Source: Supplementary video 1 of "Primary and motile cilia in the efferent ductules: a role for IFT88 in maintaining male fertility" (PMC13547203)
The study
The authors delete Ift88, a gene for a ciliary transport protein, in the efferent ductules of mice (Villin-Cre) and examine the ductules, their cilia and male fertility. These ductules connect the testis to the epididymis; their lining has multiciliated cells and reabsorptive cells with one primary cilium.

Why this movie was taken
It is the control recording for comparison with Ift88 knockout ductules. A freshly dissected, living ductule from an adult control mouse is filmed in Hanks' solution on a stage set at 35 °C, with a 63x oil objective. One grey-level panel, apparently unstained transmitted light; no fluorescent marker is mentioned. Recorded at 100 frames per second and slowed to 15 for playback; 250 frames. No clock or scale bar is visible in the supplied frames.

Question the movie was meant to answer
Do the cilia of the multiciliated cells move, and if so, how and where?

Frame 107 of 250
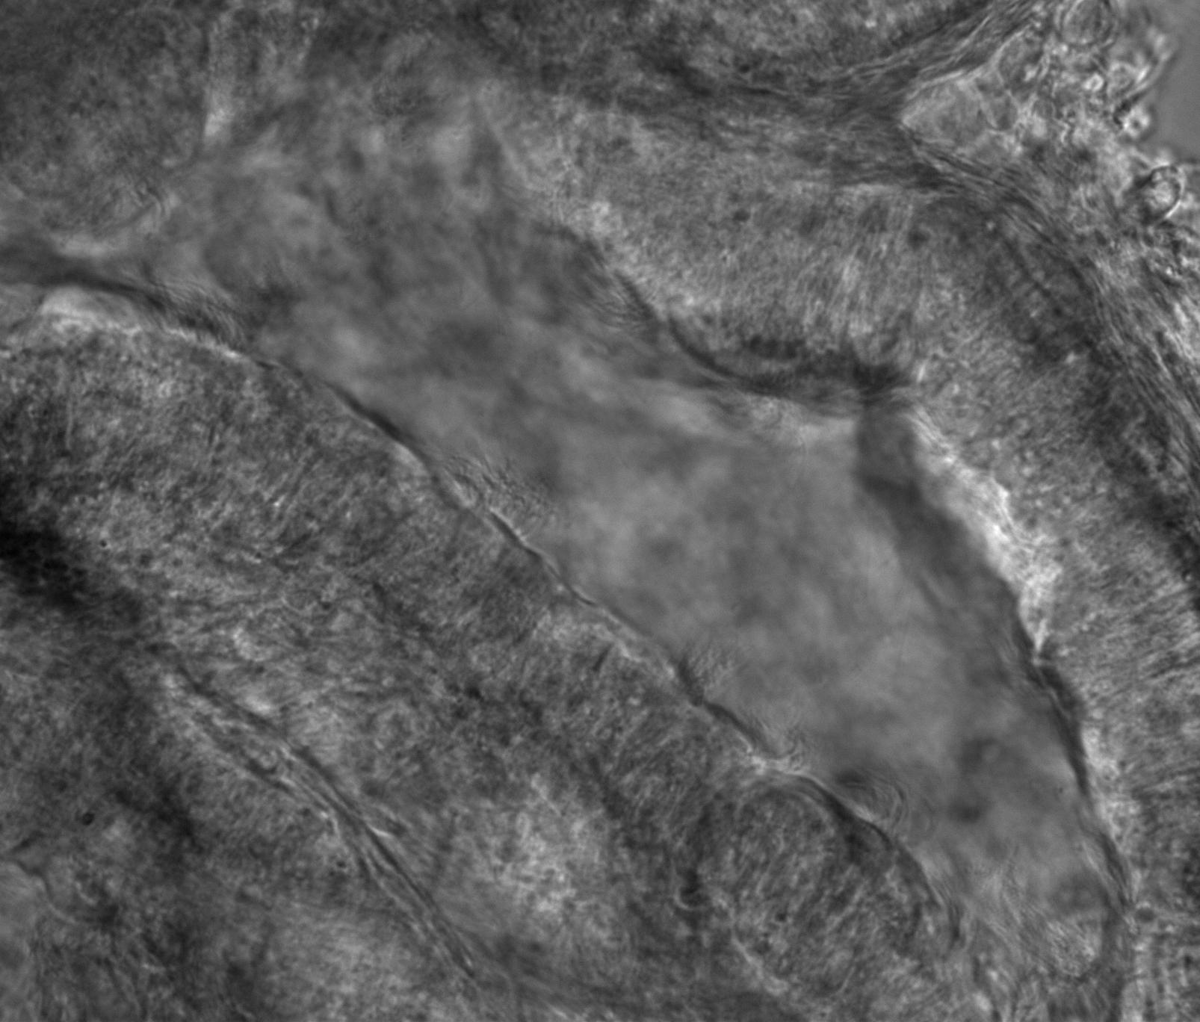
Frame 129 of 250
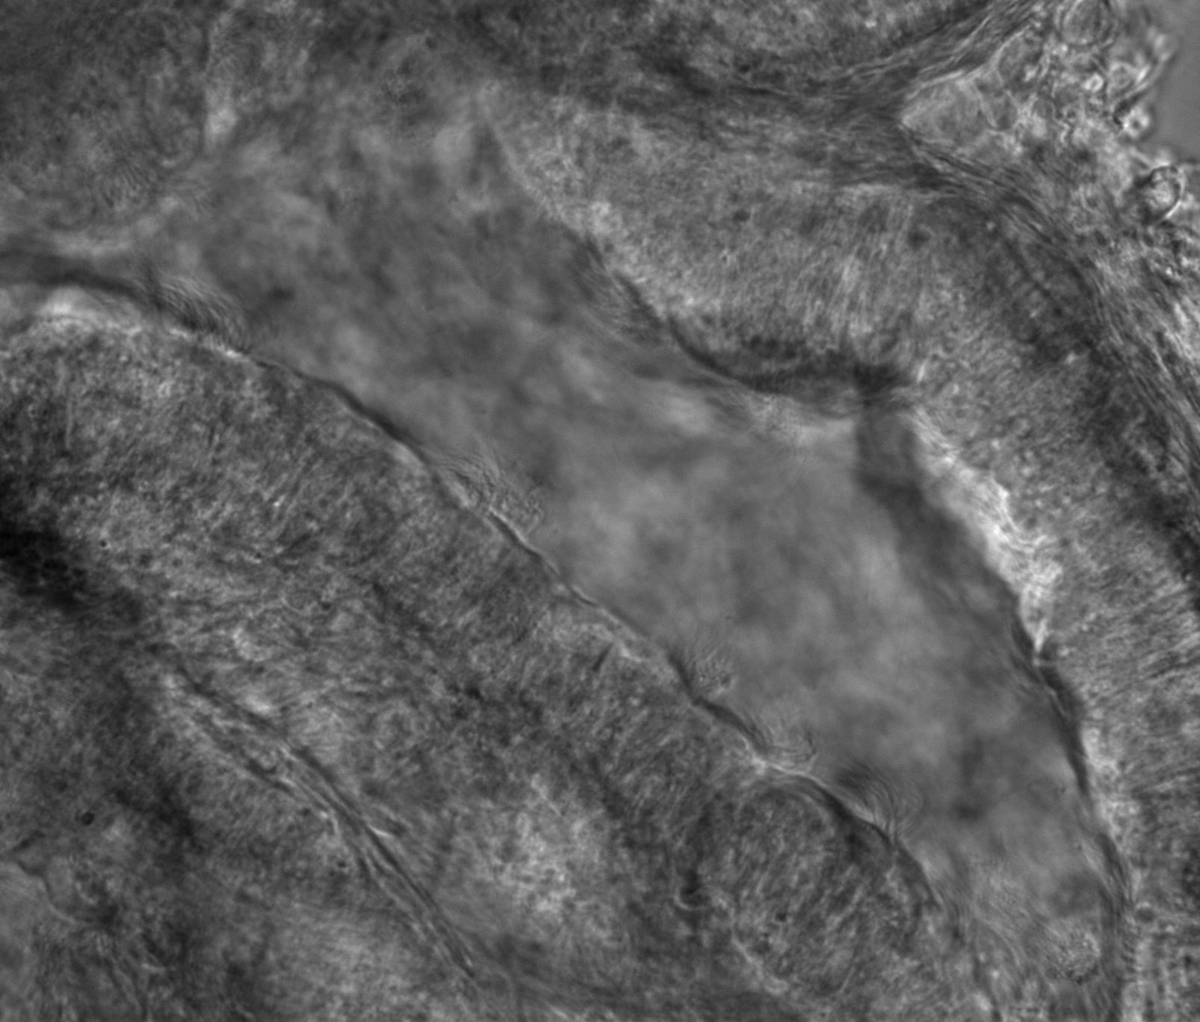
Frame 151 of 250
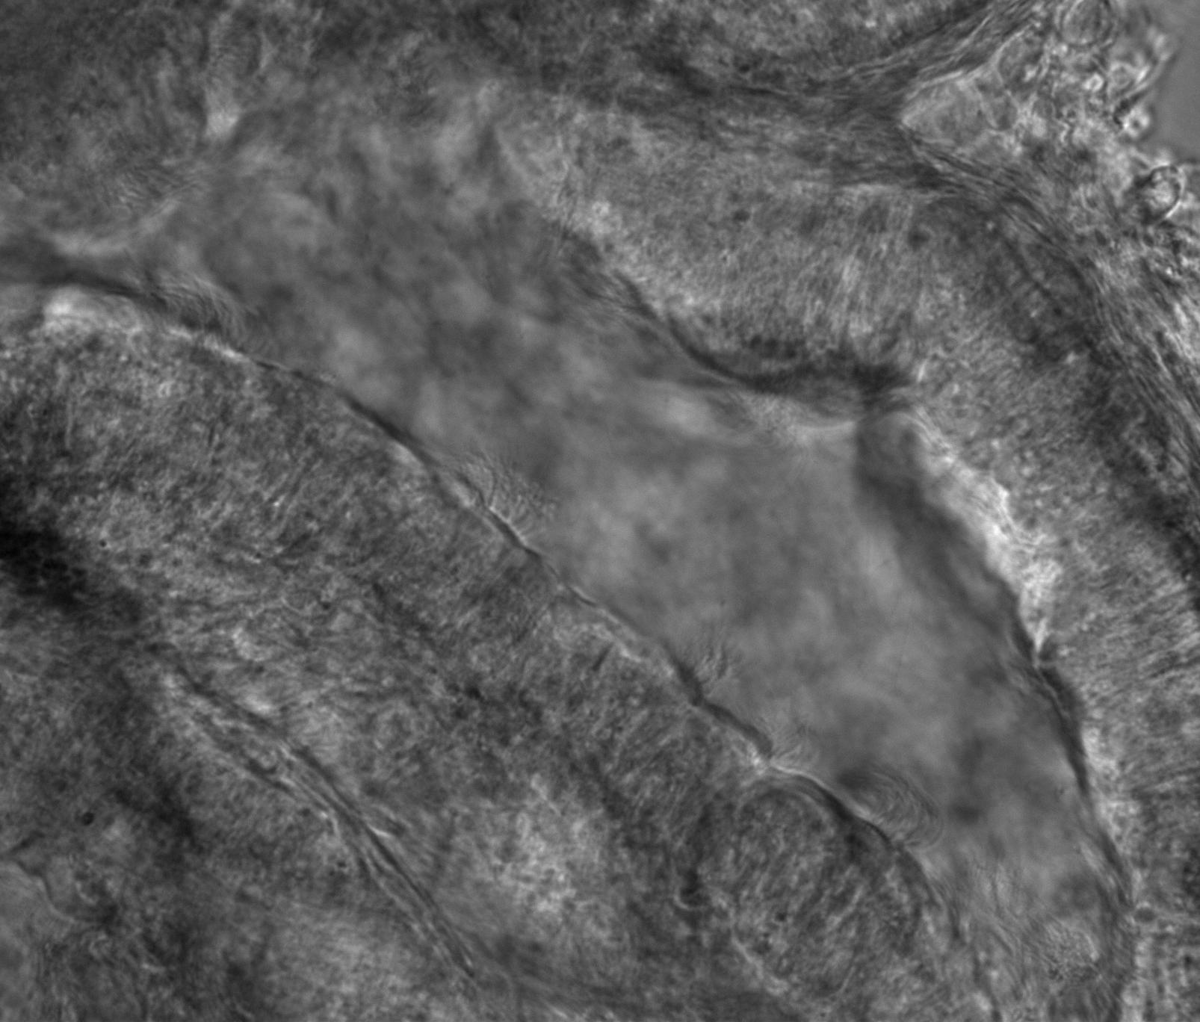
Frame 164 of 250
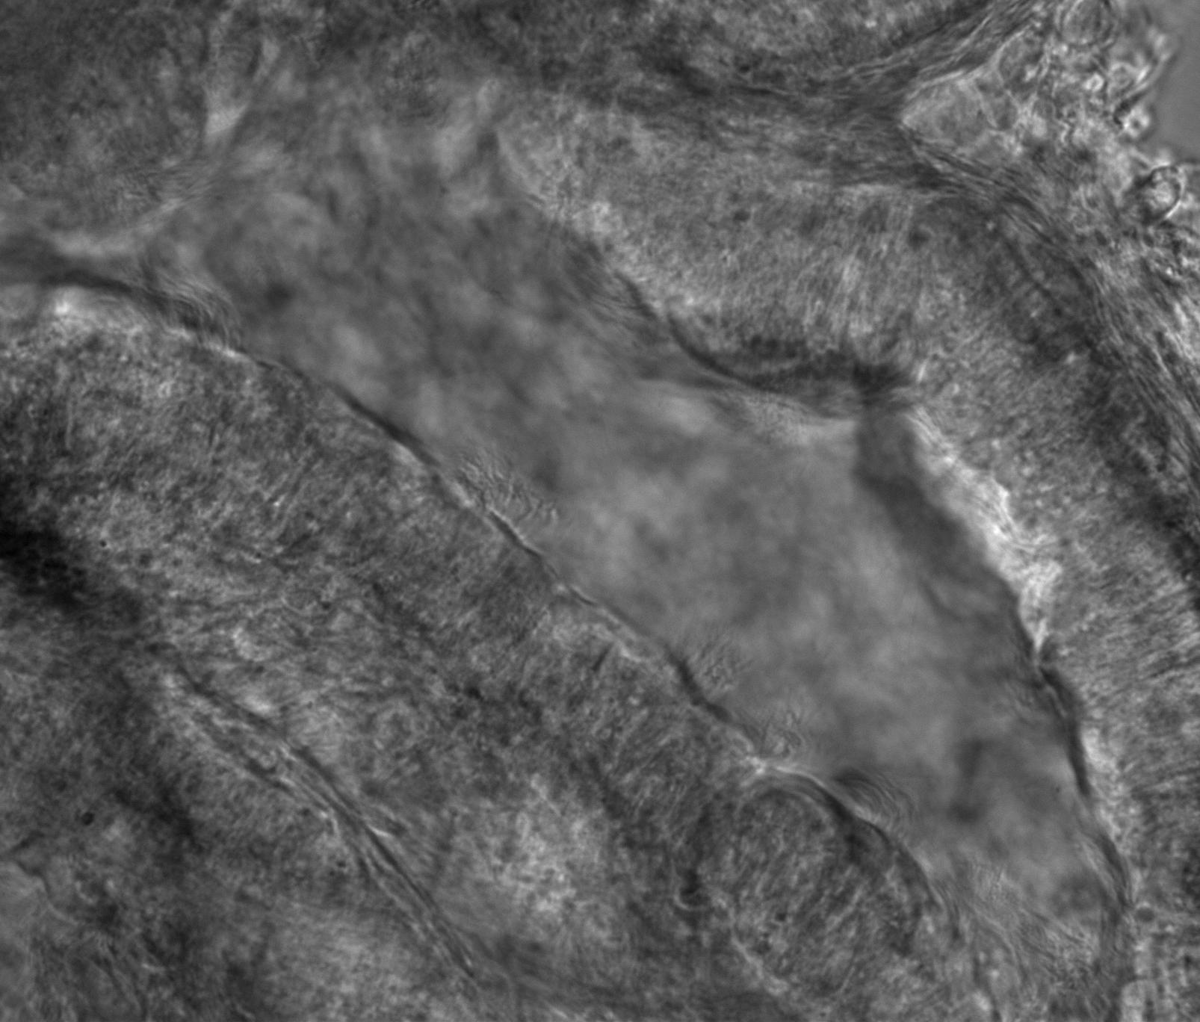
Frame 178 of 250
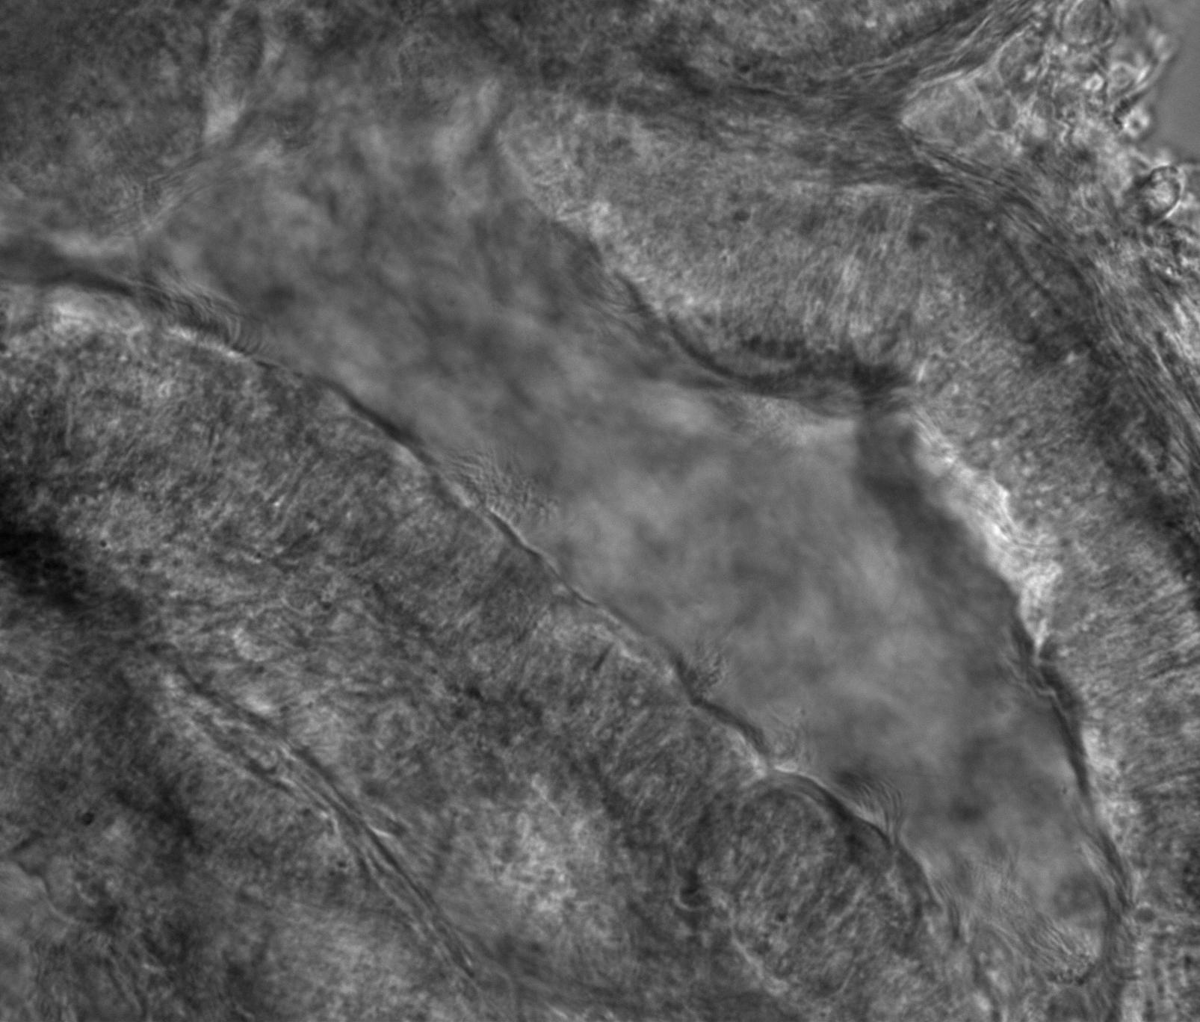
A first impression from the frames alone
One tuft changes from two unlike sweeps per cycle to a single large asymmetric sweep without changing its cycle length. Seen: to about frame 164 the tuft makes two different curls before its posture truly repeats, about every 200 ms. From about frame 165 it makes one large sweep, with a slow curl toward the fold end and a 20-30 ms swing away. The next fast swings come about 190-200 ms apart, so waveform changes while cycle length barely does. Known: efferent-duct cilia are reported to change beat direction. Inference: the early state resembles period-two beating (about 100 ms per sweep, alternating) and the later one a different waveform of the same tuft. Two cilia groups first out of step and then merging, or a change in beat plane, would look the same. A waveform switch within 2.5 s in one cell is not explained by the background.

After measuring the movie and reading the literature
One cilia tuft varies, but no proven switch
One tuft of beating cilia in a mouse efferent ductule keeps a steady 0.2 s cycle while its pattern of sweeps varies over 2.5 s, but by no more than other tufts vary and without a demonstrable switch.

The tests most needed came out against a special event. When each tuft is measured over the same number of cycles, the balance between one-sweep and two-sweep rhythm varies over a log-range of 0.70 in this tuft and 0.57-0.62 in three of the other four. Modelling the tuft as two time-shifted copies of its late stroke improves on one copy significantly in 0 of 9 windows. A second stroke per cycle is found near the tuft base in 9 of 12 cycles (p=0.03), but farther out in 8 of 12 (p=0.42). The claim is therefore narrowed to one variable tuft in one movie.

What is seen is real enough. The tuft beside the fold repeats every 20 frames (200 ms) while neighbours beat at 11-12 Hz, and cycle length changes only from about 20.1 to 19.4 frames. In the middle of the movie two unlike curls appear in each cycle, and near the end one large asymmetric sweep dominates. Tissue drift is below 0.4 pixel and there are no splices.

What the first reader inferred, a switch near frame 165 from alternating beating to another waveform, is not supported. The ratio of 10 Hz to 5 Hz power rises from 0.48 to 0.85 and falls to 0.40, starting to fall before frame 165, and the opening value is close to the closing one. A template built only from frames 206-250 finds no step at frame 165. The measuring window is 50 frames, so a small abrupt part could be hidden. Period-two beating is unlikely, though near the base the two powers are equal around frame 90.

The cause is untested. The most economical account is ordinary variation among many overlapping cilia. Two drifting groups remain possible: upright and curled cilia share some frames, and the main curl seems to jump by about a third of a cycle between frames 95 and 121. So does a slow change of waveform or beat plane. No single cilium could be traced, and it is unknown whether the tuft is one cell.

The knockout movie shows almost no periodic motion, and there is no second live control, so repetition cannot be tested. The paper reports only normal motility in controls; its video panel, Fig. 3B by legend, was read as text because no figure image would open. A review already states that efferent cilia change direction constantly, so little is left as new.

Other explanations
(a) Two distinct groups drifting in relative phase, my first choice before these tests: about 22%. For: upright and curled cilia together in single frames such as 19-21 and 141; second event in 9 of 12 cycles at r=18 (p=0.03). Against: 8 of 12 at r=26, p=0.42; second-copy fit not significant in 0 of 9 windows; train 2 is faint at frames 82-99 and in the late frames train 1 coincides with the fast swing; the phase map is patchy in control tuft B too.
(b) One population slowly changing waveform or beat plane: about 15%. For: late postures explain only 1-7% of variance before frame 140. Against: cycle-to-cycle noise and focus give the same, and other tufts also score low.
(c) Focus or out-of-focus cilia: about 8%. For: single plane. Against: tissue drift at most 0.35 px.
(d) Period-two beating at about 10 Hz: about 4%. For: unlike half-cycles mid-movie. Against: over the whole tuft 5 Hz power is at least as high as 10 Hz, although near the base and tip they are equal or reversed around frames 85-95; the neighbours at 11.2-12.4 Hz are not at twice 5.0 Hz.
(e) Splice, drift or display artefact: about 1%.

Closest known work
Nearest: PMC8834061 (opened), a review citing Yuan et al. 2019 that efferent multicilia show whip-like beating 'with constant changes in direction'. Same tissue and variable beating. What is left as new here is only a frame-by-frame description of one tuft with a steady 5 Hz cycle; no new behaviour is established. Yuan et al. was not found by the searches and not opened.
PMC9940908 (passages read), zebrafish nose: synchrony is only local and beat frequency patchy. Same: incomplete synchrony. Differs: fish; whole epithelium.
PMC7616080 (passages read), Chlamydomonas: flagella switch between in-phase and antiphase with different waveform and frequency. Differs: alga, two flagella, tested transitions.
PMC11639810 and PMC12065702, passages read: no efferent beat-pattern dynamics there.
PMC4113993 (not opened, abstract): hydrodynamic synchrony of Volvox flagella.

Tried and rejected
Sharp switch at frame 165: not supported by sliding power or out-of-sample template. Exceptional harmonic swing in C: withdrawn after matching window length in cycles. Two-copy mixture: not significant in 0 of 9 windows; an earlier version used pixel-shuffled nulls, which are meaningless, and is discarded. Two event trains: p=0.03 at one radius, 0.42 at the other. Pixel phase maps: patchy in control tuft B. Synthetic overlap of the late record changes the ratio anywhere from 0.04 to 28.6, so the ratio cannot identify a mechanism. The slanted-streak filter cannot separate swing from curl near the base. Drift and splices: excluded. Not run: tracing of single cilia, which the overlap prevents.

